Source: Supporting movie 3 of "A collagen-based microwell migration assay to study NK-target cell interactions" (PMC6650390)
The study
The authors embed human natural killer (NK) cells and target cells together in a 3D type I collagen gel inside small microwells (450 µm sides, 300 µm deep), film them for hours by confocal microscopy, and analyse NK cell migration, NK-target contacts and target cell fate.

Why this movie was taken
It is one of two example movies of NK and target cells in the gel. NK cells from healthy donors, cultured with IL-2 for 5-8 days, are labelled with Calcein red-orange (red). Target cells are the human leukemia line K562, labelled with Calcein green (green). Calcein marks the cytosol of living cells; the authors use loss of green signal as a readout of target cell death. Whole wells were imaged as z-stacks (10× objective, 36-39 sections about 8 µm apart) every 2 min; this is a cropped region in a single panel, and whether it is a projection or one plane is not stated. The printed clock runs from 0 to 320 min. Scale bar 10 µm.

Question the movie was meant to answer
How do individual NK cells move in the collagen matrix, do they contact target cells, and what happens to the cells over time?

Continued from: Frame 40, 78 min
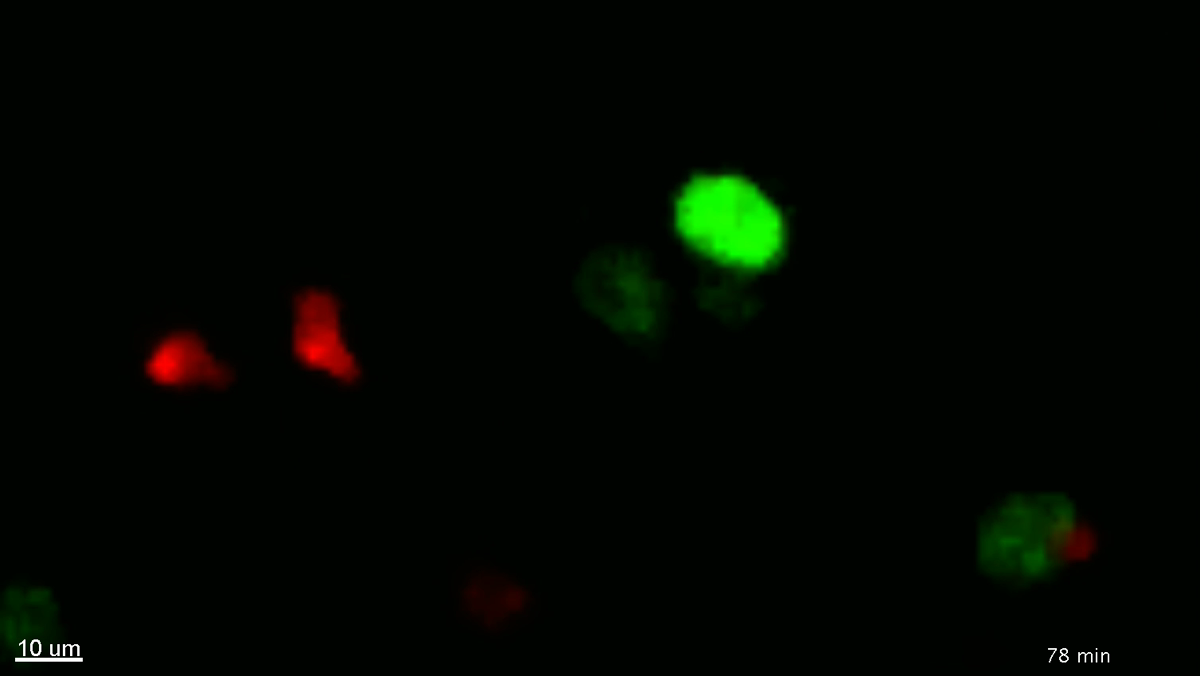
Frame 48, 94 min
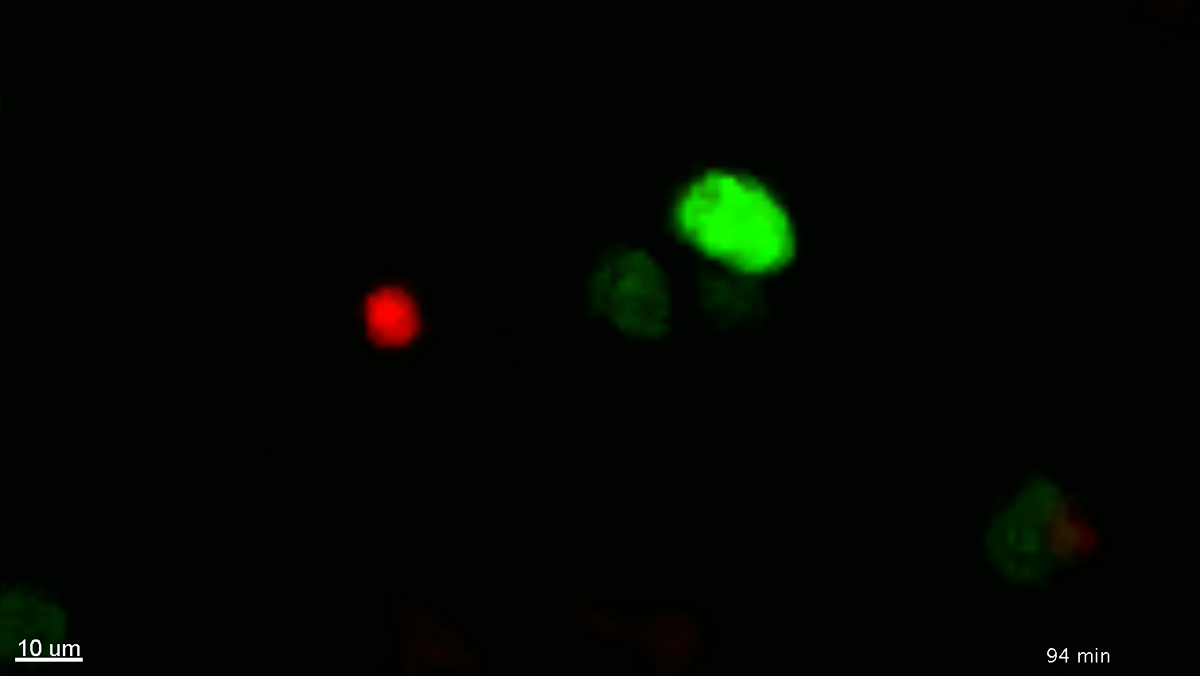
The right-hand K562 cell now takes a clear hit while its NK cell stays attached. Its calcein falls by almost half between 90 and 92 min and does not recover by 94 min, when the cell is also more tapered; the dim K562 cell in the cluster keeps its level over the same minutes, so bleaching or a general fade does not explain it. The NK cell, about 62 min into overlap, remains compact at the target's edge and then overlaps it more broadly, so detachment did not follow. A partial, step-like loss fits dye escaping through a membrane breach that is limited or quickly repaired; a depth shift is less likely but possible.

The free NK cells split between fast travel and a rounded pause. The one farther from the targets reverses its polarity, passes below its neighbour by 80 min and covers roughly 40 µm more by 88 min, branching briefly and dimming near the field's edge. The apparent killer fades there by 84 min; two faint NK cells at that edge by 92-94 min cannot be identified.

The neighbour stays mostly rounded until 88 min, then builds a front toward the K562 cluster, crawls about 17 µm and rounds up again some 20 µm short. The bright K562 cell keeps its calcein.

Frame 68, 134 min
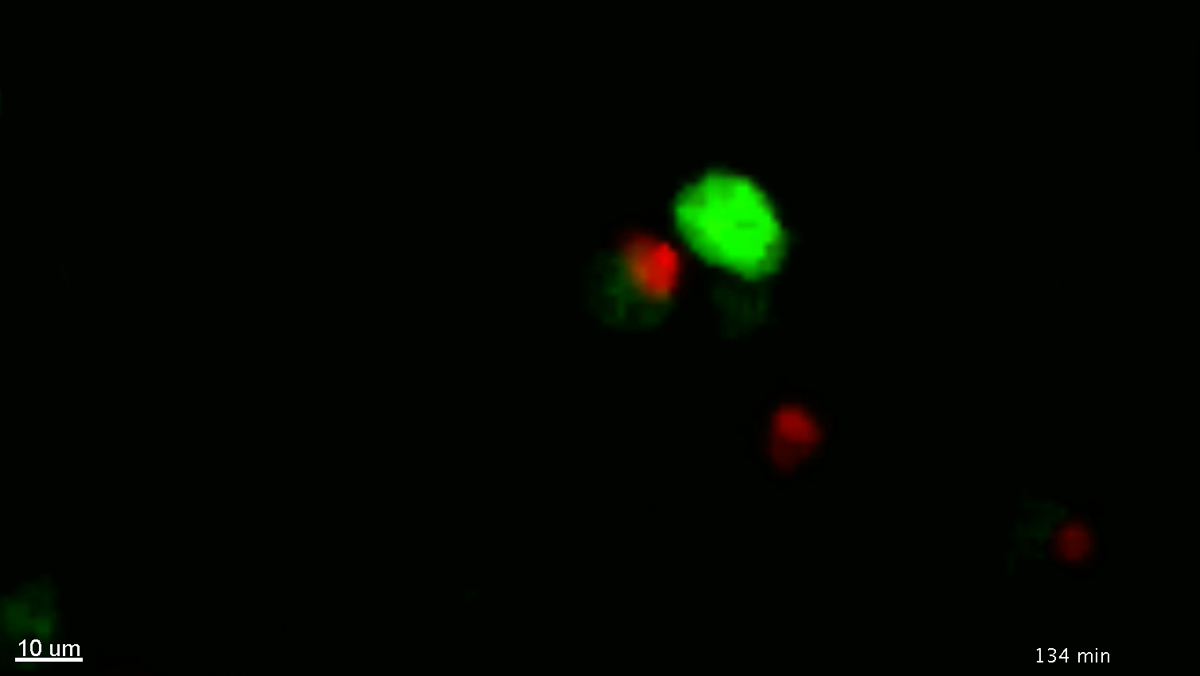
The right-hand NK cell now appears to have killed its K562 neighbour after long contact, in steps rather than by a steady fade. The target holds roughly half of its 90 min calcein from 96 to 104 min, loses most of that by 108 min as it shrinks and turns patchy, and keeps under a tenth from 110 min. The other dim K562 cells barely change. Some 75 min of overlap came first, so death-receptor killing, the slower route (PMC10175623), or several granule hits that finally overwhelmed repair could both explain it. The NK cell spreads over the remnant, then rounds up at its edge by 134 min.

The NK cell that had paused short of the cluster detours upward, then arcs back, arguing against straight homing. By 128 min it has elongated between the bright K562 cell and a dim one, and by 134 min it compacts over the dim one. The companion side view shows it above that cell at 130-132 min and coming down, so overlap preceded real contact. Both keep calcein.

A dim NK cell emerges over the bright K562 cell's edge at 98-100 min and leaves without any dye loss, probably passing at another depth. Another crawls in from below and rounds up, touching no target.

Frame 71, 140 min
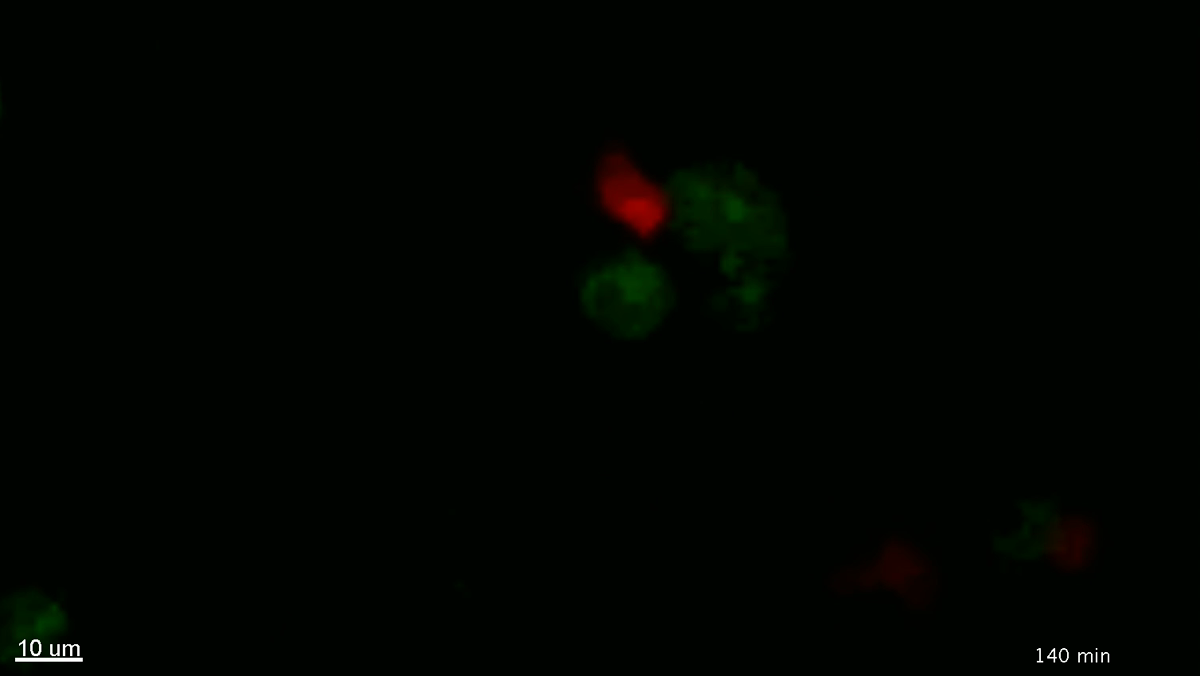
The NK cell in the cluster has made the movie's clearest apparent kill, of the bright K562 cell. It rounds up and slides off the dim target, presses against the bright one by 138 min, and by 140 min that target has lost nearly all its calcein. The companion side view shows the NK cell level with the target and against its flank at 138 min, and the dye vanishing in the same step, so this contact is supported in depth too. A patchy outline of similar size remains in place while its dim neighbours stay visible, so movement or lost focus is unlikely. Loss within one 2 min step fits perforin opening the membrane and releasing cytosolic dye; perhaps the residue is dye held in organelles. The NK cell is already elongating, one end still at the target, perhaps beginning to detach.

The dim target keeps its signal, so that contact was brief and without visible lysis. The lysed cell now resembles its dim neighbours, so some may have leaked dye earlier. The right-hand target's faint remnant only flickers and does not regain dye, which supports its death.

The free NK cell crawls about 25 µm away, dimming.

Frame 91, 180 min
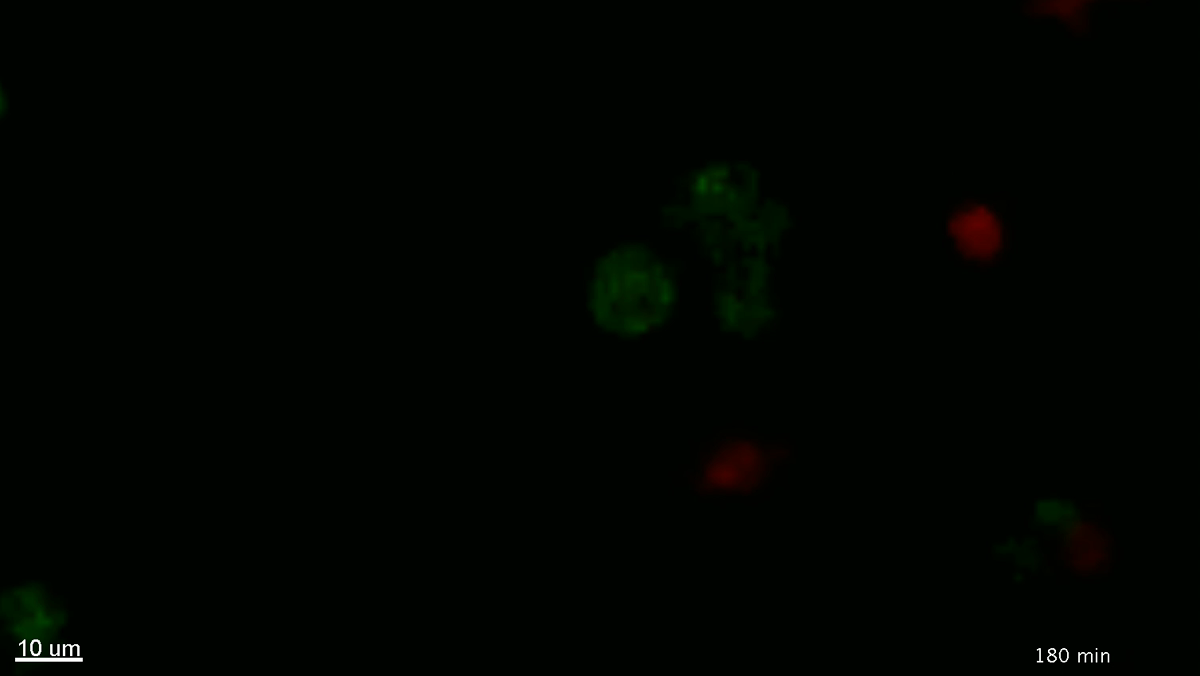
The NK cell that apparently lysed the bright K562 cell now lets go and resumes crawling. By 146 min its rounded front has moved about 12 µm away, with a narrow rear still pointing back at the target; it continues at about 2 µm per minute, pauses rounded near 152 min, and has almost left the field by 166 min. Killer lymphocytes that fail to lyse a target are known to stay attached longer (PMC10175623), so prompt release fits a successful hit and frees the cell for another, but this one touches no second target in view.

Its target regains no calcein over 40 min, only a patchy, flickering residue in the same place, which strengthens the case for lysis over a depth shift. The untouched dim neighbours keep weak signals.

Two other NK cells search: one enters long and thin, bends back toward the cluster and rounds up some 25 µm away; another, probably the free cell that had crawled away from below the cluster, passes under the right-hand pair, turns back along the field's lower edge and reaches about 16 µm below the cluster. The right-hand NK cell stays rounded beside its target, whose remnant often appears as two faint pieces, fitting death with fragmentation, though too dim for certainty.

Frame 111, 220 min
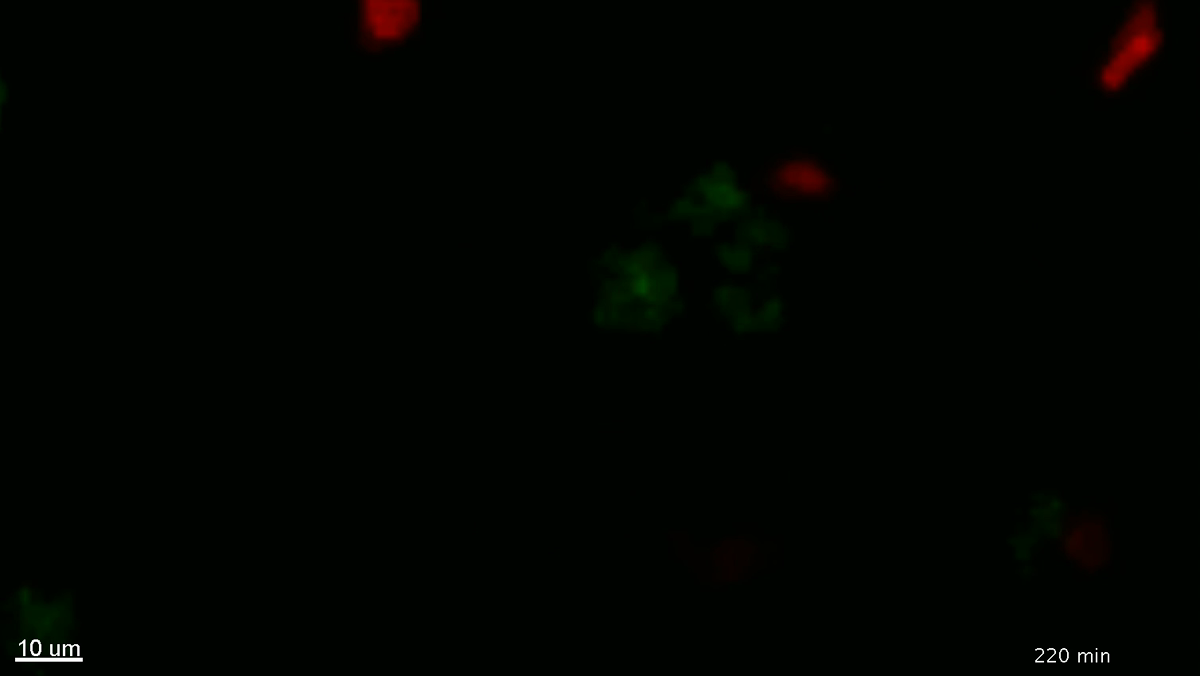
The rounded NK cell near the cluster ends a pause of at least 26 min and crawls to its edge. Still spherical at 206 min, it has polarised by 214 min with a compact front toward the targets and a faint tail behind. It covers about 29 µm by 220 min and stops some 4 µm short of the upper K562 cell. Rounding is therefore a reversible resting state, and actin polarity probably re-formed at one side. Contact is not yet visible.

The other searcher, apparently one cell throughout, takes a loop instead. It stretches and branches, rises past the left K562 cell, rounds up with a small knob by 206 min, then goes back below the cluster, fading. It comes within about 7 µm near 198 min without touching, again arguing against straight homing.

Brighter NK cells enter from above. The wider companion side view follows the killer of the bright K562 cell without a break, and by its position the one entering at about 212 min, above and left of the cluster, is that killer returning, still motile and dye-filled after its kill.

The cluster's K562 cells become patchier but lose no calcein abruptly, so no new kill is evident. The right-hand NK cell remains beside its faint remnant.

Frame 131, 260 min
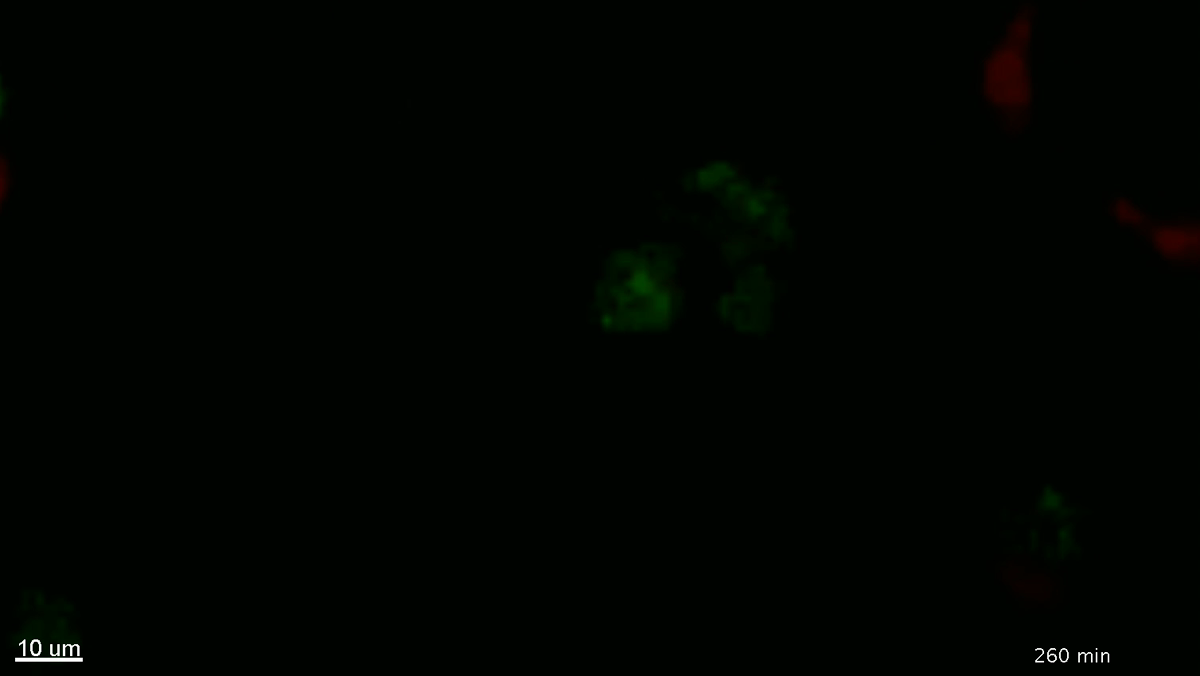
The NK cell at the cluster's edge passes across the targets without a kill. By 226 min it has thinned into a dim, branched strand between the upper and left K562 cells; it overlaps the left one from about 226 to 232 min, rounding up there at 230 min, then leaves on the far side by 234 min and loops back above the cluster by 240 min. Both targets keep their weak, patchy calcein through 260 min. The overlap need not be contact: the companion side view shows these targets but not this NK cell, which suggests it passed at another depth. Otherwise too little activating signal built up, or the dim cells were already damaged.

The bright NK cell from above, which the side view identifies as the killer of the bright K562 cell, rests rounded until about 234 min, then polarises and crawls roughly 28 µm between 246 and 254 min, passing close to the K562 cell at the field's edge, which is still labelled afterwards.

The right-hand NK cell stretches away at 230-234 min, rounds up again by the remnant, then from 246 min crawls around to its lower side, where it lies faintly by 260 min. Another NK cell visited at 226 min. No new kill is evident.

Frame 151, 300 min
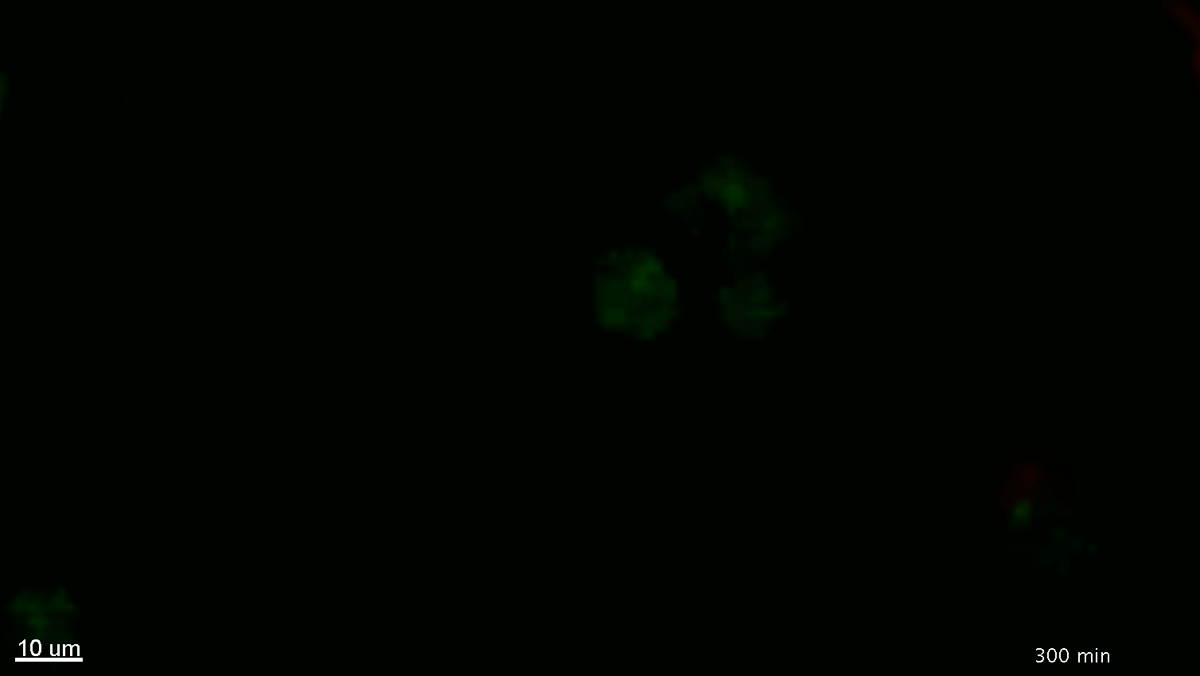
NK traffic through this part of the gel thins out, leaving one NK cell still closely associated with a target. The two free NK cells at upper right change shape and direction; one is faint and branched at 266 min, and both are gone by 270 min. A brighter NK cell enters at 288 min, turns within about 20 µm of the edge and has left or nearly left by 300 min. Such short visits fit patrolling cells that receive no stop signal.

The NK cell below the right-hand remnant, probably its long-term partner, is not settled there. At 268 min it stretches along the remnant's right side, by 270 min it is a compact sphere there, about 10 µm away, and by 274 min it is back below. It then edges around the remnant until 294 min and moves roughly 13 µm to its upper side by 300 min. A bright speck of remnant now lies against it, perhaps displaced by the crawling NK cell. Adhesion, or continued scanning of a dying target, could keep it circling there.

No NK cell visibly touches the K562 cluster. Its weak, patchy calcein persists without abrupt loss, which strengthens the case that the earlier sudden loss after contact was NK killing rather than dye decay.

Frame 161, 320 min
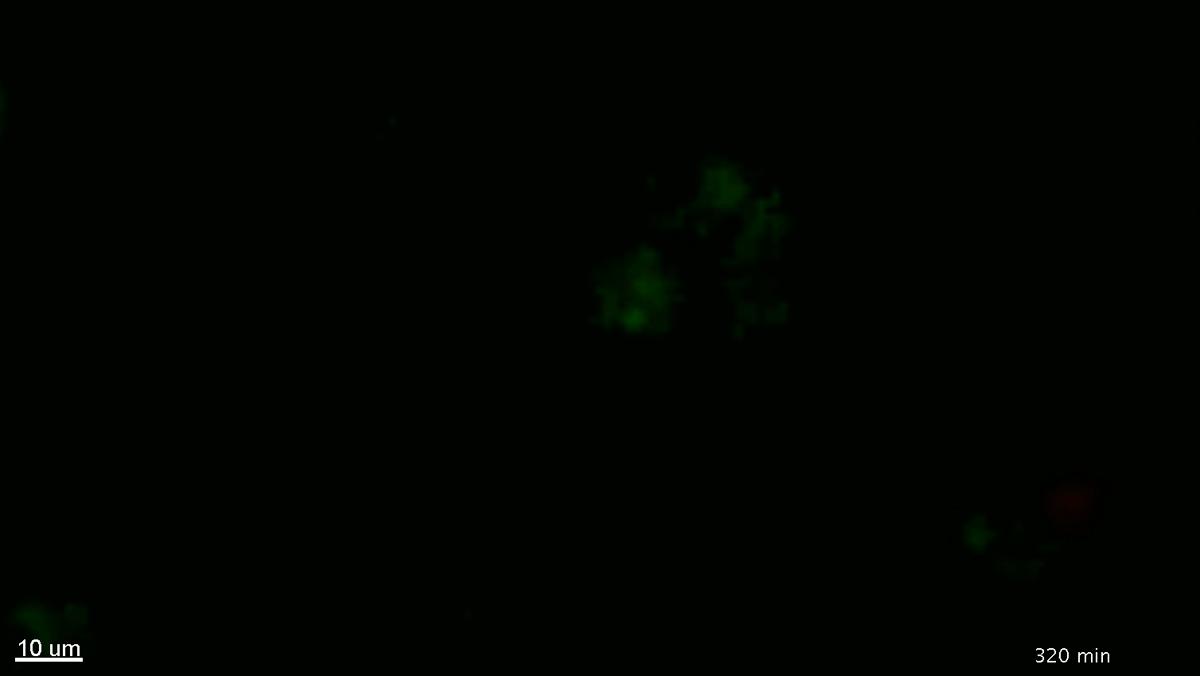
The right-hand NK cell, probably the long-term partner, makes one quick move around the dying target and then settles again. By 302 min it has left the upper side of the remnant and is compact on its right side; at 304 min it is a very dim arc farther out, probably stretched thin. By 306 min it has rounded up about 7 µm from its start, then barely moves to 320 min.

The brighter remnant fragment shifts about 7 µm the other way between 300 and 304 min and then stays put. This weakens the suggestion that adhesion held fragment and killer together; probably the crawling NK cell pushed the debris or the surrounding fibres, though uneven brightening of one remnant could mimic displacement. Faint pieces remain between them.

No NK cell touches the K562 cluster, whose patchy calcein only flickers. The movie thus ends with two apparent fast kills after brief contacts, one stepwise death during prolonged contact, and several encounters without visible killing.

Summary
NK cells search collagen by crawling with an actin-rich front and a narrow rear, pausing as spheres and repolarising. They kill only after some contacts. From 0 to 60 min, NK cells crawled at up to roughly 10 µm per minute, branched, reversed and crossed one another, often passing K562 cells without stopping. One rounded against the lower K562 cell at 62 min; that target's calcein was gone by 64 min, and the NK cell was creeping on by 70-74 min. Another reached the cluster from about 128 min, and the bright K562 cell lost nearly all its calcein between 138 and 140 min. That NK cell had moved away by 146 min. Such abrupt loss fits perforin-mediated lysis. The right-hand NK cell overlapped its target from about 30 min. That target lost about a third of its calcein as overlap began, almost half the rest at 90-92 min, and most of what remained at 104-108 min. After 140 min, NK cells visited and left without another evident kill, and the remaining targets became patchier and slowly dimmer.

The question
The movie answers the question partly. Individual NK cells alternate fast, winding crawling with rounded pauses, clearly seen at 28-54 and 78-94 min, with no consistent homing to targets. They do appear to contact targets, but overlap in this view alone cannot prove contact. The bright target's loss at 138-140 min, not reversed by 320 min, is the strongest evidence of killing, because the companion side view also shows the NK cell level with the target and against it. The loss at 62-64 min is probably another kill, though not even an outline was left, so displacement is possible. The right-hand target's stepwise loss is probably a kill as well: neighbours did not fade with it and its signal never recovered. The overlap at 226-232 min without loss may not have been contact, since that NK cell is missing from the side view that shows the targets. Calcein alone cannot identify the death pathway.

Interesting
1. Fast and prolonged killing coexist: minutes after contact versus about 75 min of overlap with three drops in calcein, at 28-30, 90-92 and 104-108 min. The steps could mean repeated sublethal perforin hits with repair between them, or a late death-receptor death. Confidence is moderate for the steps and low for their cause, with one target. Calcium and membrane-impermeant dye imaging in targets, granzyme B and caspase-8 reporters, and perforin or Fas-ligand/TRAIL blockade would test it.

2. The lysed bright cell keeps a patchy residue from 140 to 320 min, resembling its dim neighbours, whereas the lower target vanished without one. Dye may remain in organelles, and some dim "targets" may have been damaged before filming. Confidence is high for the residue and low for its meaning. A membrane-impermeant DNA dye present from the start, with an organelle marker, would separate leaky from intact cells.

3. By the companion side view, the killer of the bright K562 cell left the field, returned at about 212 min and left again by 260 min without another visible kill, while several NK cells that seemed to meet others or targets were missing from that view. Many encounters may therefore be crossings at different depths, and a successful killer need not kill again soon. Confidence is moderate, because the limits of the side view are not stated. Full 3D tracks scored by true contact distance would test it.

